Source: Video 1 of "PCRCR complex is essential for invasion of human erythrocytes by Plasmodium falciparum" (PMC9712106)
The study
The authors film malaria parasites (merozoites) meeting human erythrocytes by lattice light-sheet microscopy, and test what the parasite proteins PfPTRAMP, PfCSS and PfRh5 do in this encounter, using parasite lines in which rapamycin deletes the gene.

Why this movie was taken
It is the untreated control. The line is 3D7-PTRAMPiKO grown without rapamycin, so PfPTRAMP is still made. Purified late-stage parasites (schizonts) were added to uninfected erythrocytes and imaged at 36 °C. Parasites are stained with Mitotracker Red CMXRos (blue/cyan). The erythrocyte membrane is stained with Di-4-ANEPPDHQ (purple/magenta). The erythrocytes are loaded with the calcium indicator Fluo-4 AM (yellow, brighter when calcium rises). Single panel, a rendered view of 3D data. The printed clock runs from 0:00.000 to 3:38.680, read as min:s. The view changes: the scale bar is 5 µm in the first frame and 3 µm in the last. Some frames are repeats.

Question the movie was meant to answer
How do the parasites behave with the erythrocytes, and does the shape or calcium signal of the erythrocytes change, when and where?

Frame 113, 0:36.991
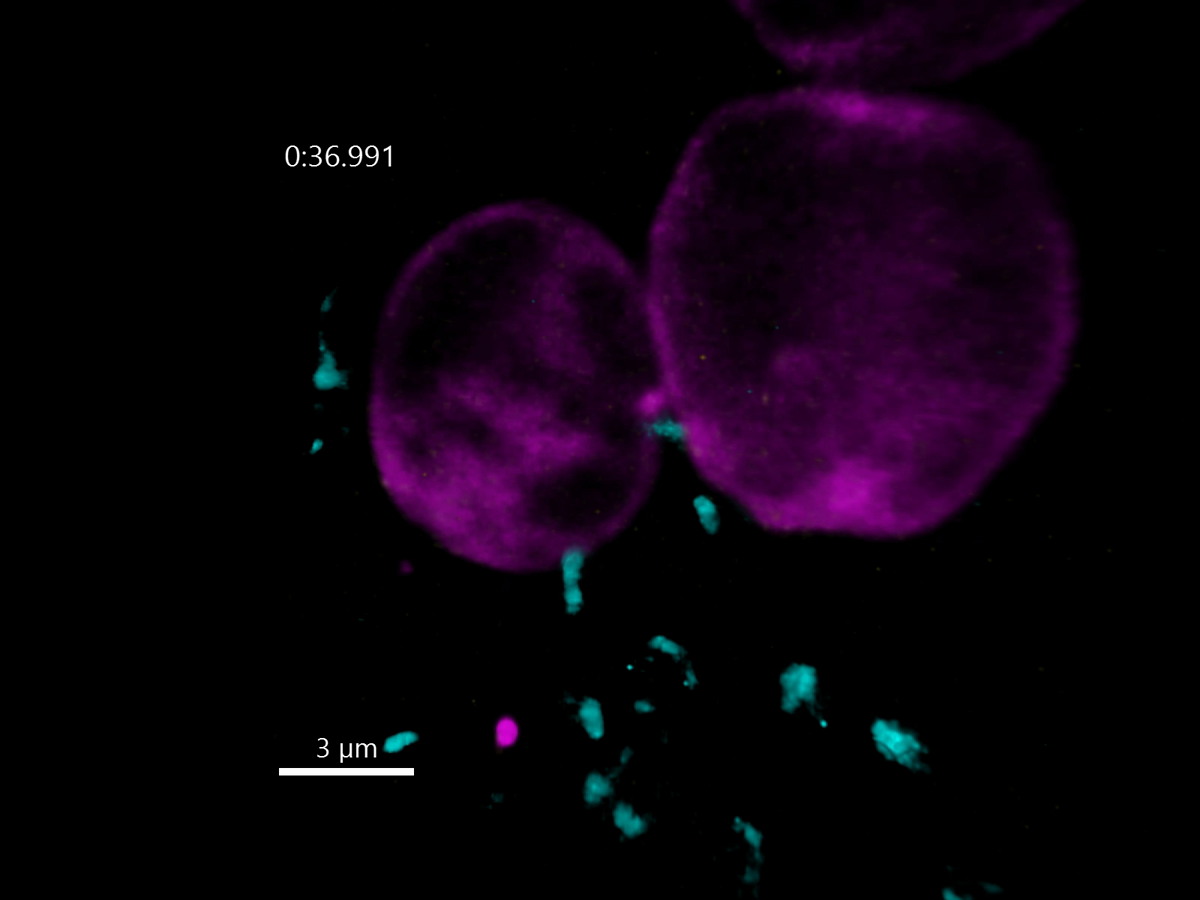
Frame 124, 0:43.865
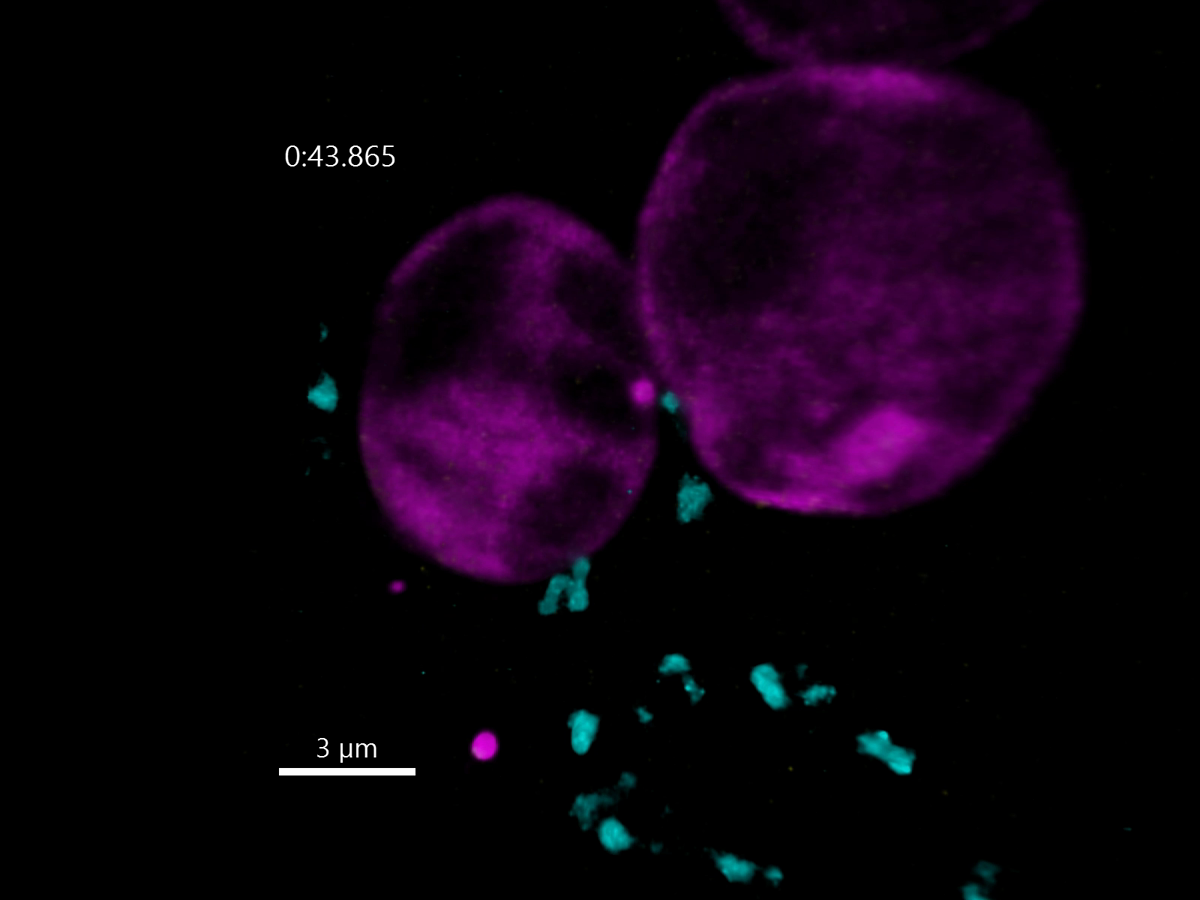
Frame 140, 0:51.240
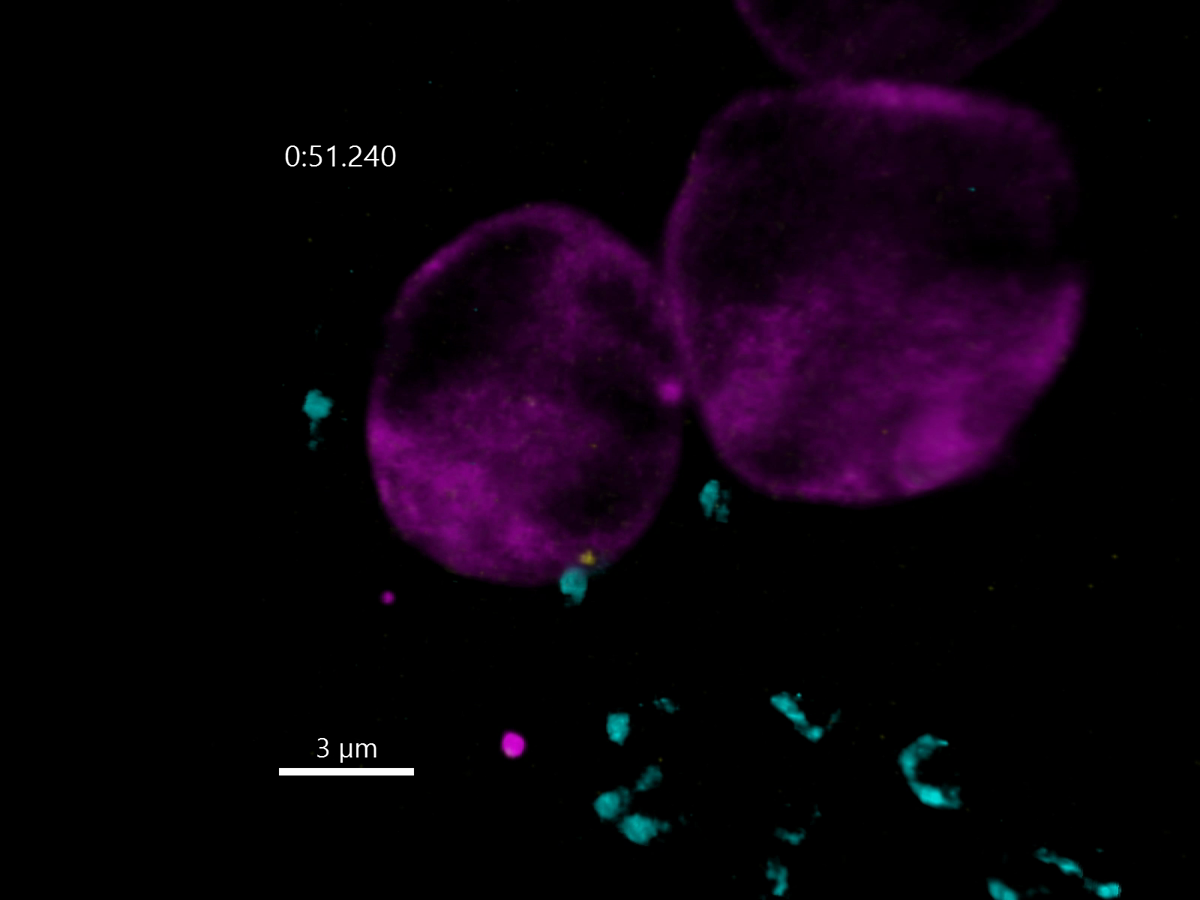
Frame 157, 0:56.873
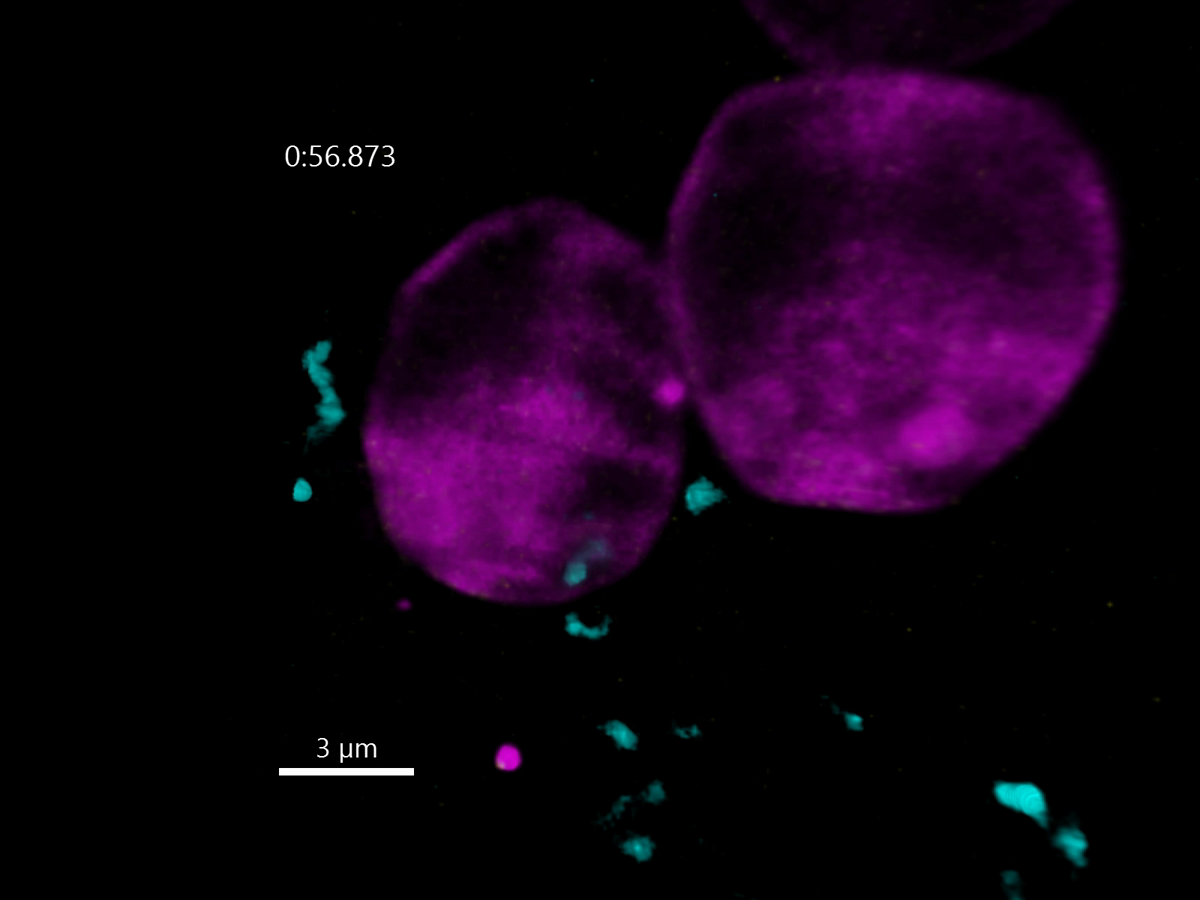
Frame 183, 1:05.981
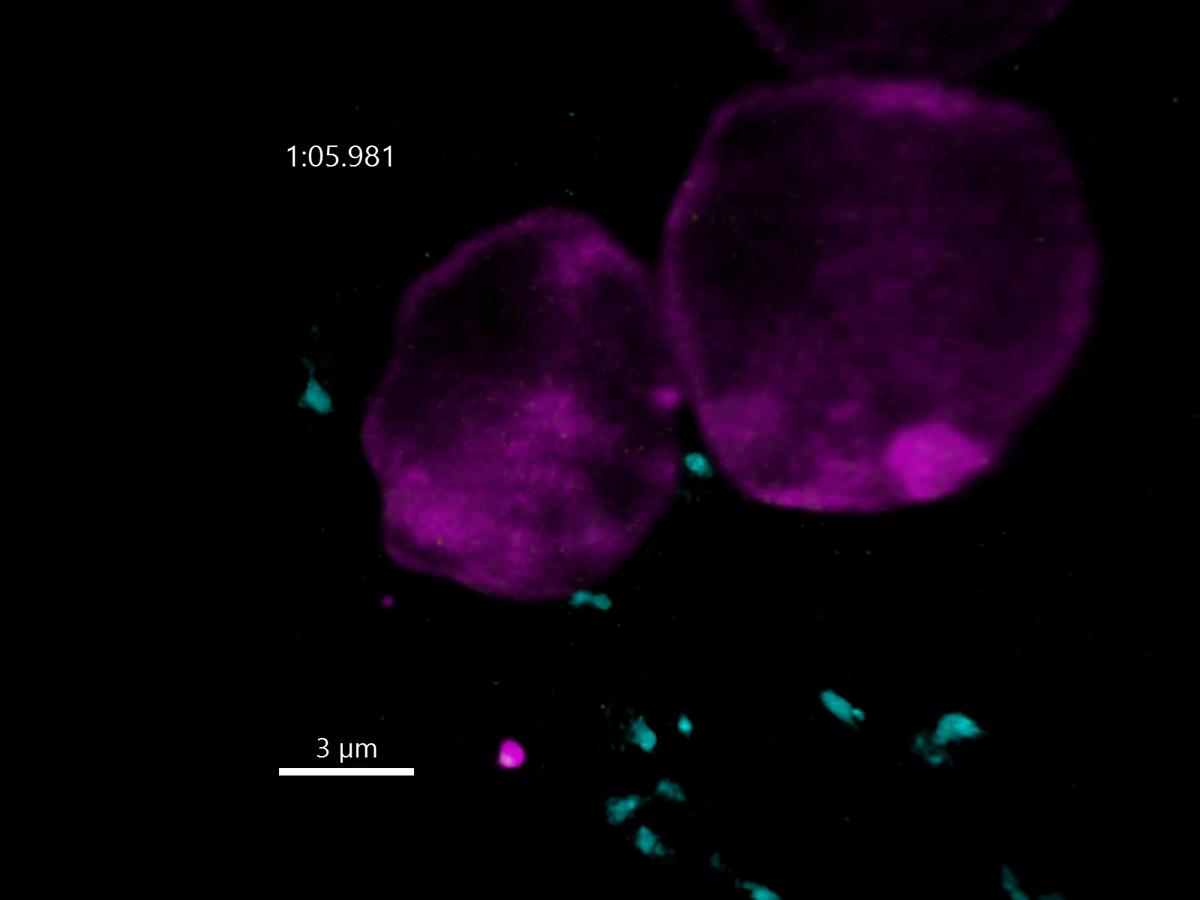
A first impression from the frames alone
A merozoite may briefly engage the unwatched far side of the larger erythrocyte just before that edge deforms. Frames: near 47 s (frame 129) a small dim Mitotracker body lies just inside the upper far flank of the larger cell. In the same volume the rim beside it carries a new bright membrane spot, still there near 50 s. By 51-53 s the far outline is angular and partly lost, and by 57 s it has rounded out again. My notes put this excursion down to recoil with no parasite present, so this body was missed. Knowledge: merozoites bend the membrane seconds before a calcium step, and crenation follows internalisation after about half a minute. Inference: a parasite above or below the cell may have pushed on it here. It could even be the parasite that triggered this host, since polygonal shape near 83 s comes about 36 s later. The body is seen in about one volume, so chance overlap in depth is a serious alternative.

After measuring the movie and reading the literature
A brief parasite sighting beside a dented cell
A parasite-like body appears over the far side of the larger red cell in one 3D snapshot, and that side is briefly notched two snapshots later, but the film cannot show that they touched, and another parasite is a likelier reason for the cell turning spiky.

The test that would decide this, the distance in depth between the body and the membrane, cannot be run on a single rendered view. My substitute came out against me: I had taken the undimmed membrane colour over the body as proof that it lies behind the cell, but at equal brightness front and dim merozoites in Video 2 overlap (0.64-0.89 and 0.44-0.77). I withdraw that claim.

Merozoites push on red cells before entry, and an entered cell usually turns spiky about half a minute later. The first reader saw a body over the unwatched flank of the larger cell just before that edge deformed. Both are there. The body is in 1 volume of 69, at 0:45.7, and is the only one of its size on that flank. A bright rim spot 2.2 µm away lasts two volumes. At 0:51 the edge has a local notch, with shape changes of 8-24 px over three steps, against 1.3-5.5 px in the other 22 of 25. I first called the outline change ordinary; for the local notch that was wrong.

What ties the two is timing alone, in one event, chosen after the fact. No body is visible in the two later volumes, when the edge changes. The upper half of the cell dims at 0:51, and a lower threshold fills much of the notch, though not all. Equal dimming at two other times made no notch. No calcium signal is seen, but this counts little, since Table S1 lists 0% calcium flux for this line's invasions.

The claim that this parasite triggered the spikes is weaker. A merozoite at the junction between the cells is found in 6 of 6 volumes from 0:31.6 to 0:45.7 and is then gone; a Mitotracker body appears inside the larger cell beside it in 6 of 9 volumes from 1:08.6. Spikes start about 37 s after it fades; published means after internalisation are 31-38 s. That chain has a 20 s gap, rests on a faint patch whose excess drops at 0:45.7-0:48.6, and comes from one cell.

The paper does not mention this body. Transient dents by merozoites are known from the same group and method. I put unrelated overlap at 50%, a brief failed contact at 38%, debris at 8% and a trigger at 4%. Even the contact reading would add one instance of a known behaviour.

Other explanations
(a) Brief contact or push by this body, without calcium or entry. About 38%. For: same flank, within 6 s, both unique. Against: no body in the two later volumes; rim spot 2.2 µm away; depth unknown. Lack of calcium is weak evidence: Table S1 lists 0% calcium flux for all 12 successful invasions of this line, although Video 1 itself shows flashes.

(b) This body triggered the crenation. About 4%. Against: no parasite stays at the flank, and the junction merozoite is a better candidate. A body at the junction of the two cells is found in 6 of 6 volumes from 0:31.6 to 0:45.7, shrinking overall (1038, 1318, 1073, 916, 532, 281 px), gone at 0:48.6. No separate Mitotracker body is detected inside that corner in 7 of 7 volumes from 0:48.6 to 1:06. One of more than 200 px is there in 6 of 9 volumes from 1:08.6 to frame 203, clearest from 1:17.7 (1051 px). Crenation, by eye at about 1:23-1:25, is about 37 s after the junction body fades. Against this candidate: the 20 s gap; the linking dim patch rises from 0:40 while the body is still visible; patch minus control falls to 0.009 and 0.008 (green/red) at 0:45.7-0:48.6 before rising to 0.047 at 1:06; no flash there (maximum 9.8); another merozoite stays near that corner. n = 1 cell.

(c) Debris, aggregate or detector event: about 8%. Above specks, smaller than a typical merozoite.

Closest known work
Nearest: PMC8206130 (opened, passages): same group, dye and method, one volume per 2.8 s. Merozoite-erythrocyte contacts give transient deformations and sometimes marked ridges or folds. Same: a passing dent after contact would be ordinary. Differs: there the contact is measured in 3D.

PMC4344246 (opened, passages): deformation lasts from a fraction of a second to several seconds; about half of 3D7 contacts invade; brief contacts without definite deformation were not counted; echinocytosis starts on average 31-38 s after internalisation. Same: timing of a short dent, and of crenation after the junction parasite. Differs: no far-side contact on a cell already being entered in the passages read.

PMC5333951, PMC9008539: search entries only, not opened.

Left as new: nothing in kind; at most one more instance, on a cell with another parasite at its opposite side.

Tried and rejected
WITHDRAWN: the claim that unreduced membrane colour shows the body is behind the cell. A check compared it with much brighter front merozoites (red ratio 0.01-0.07 in 9 of 10). At matched brightness, Video 2 front merozoites give 0.64-0.89 and the dim ones 0.44-0.77, so the test does not separate front from back. In the main movie the body gives 1.04 and merozoites taken as internal 0.82-1.11 (9 of 9), but there is no front control.

WEAKENED: 'the outline also shifts without a body'. True for whole-edge shifts, not for the local notch. 'Notch is only dimming': part remains at the lowest threshold.

Clock crops failed twice, then worked. Blue-minus-red could not follow the junction parasite from 0:48 to 1:08. Area and solidity are clipped at x=655. Linking the body to the free one at (1019,627), 9.5 µm away, is untestable. Methods search for scan order gave nothing useful.

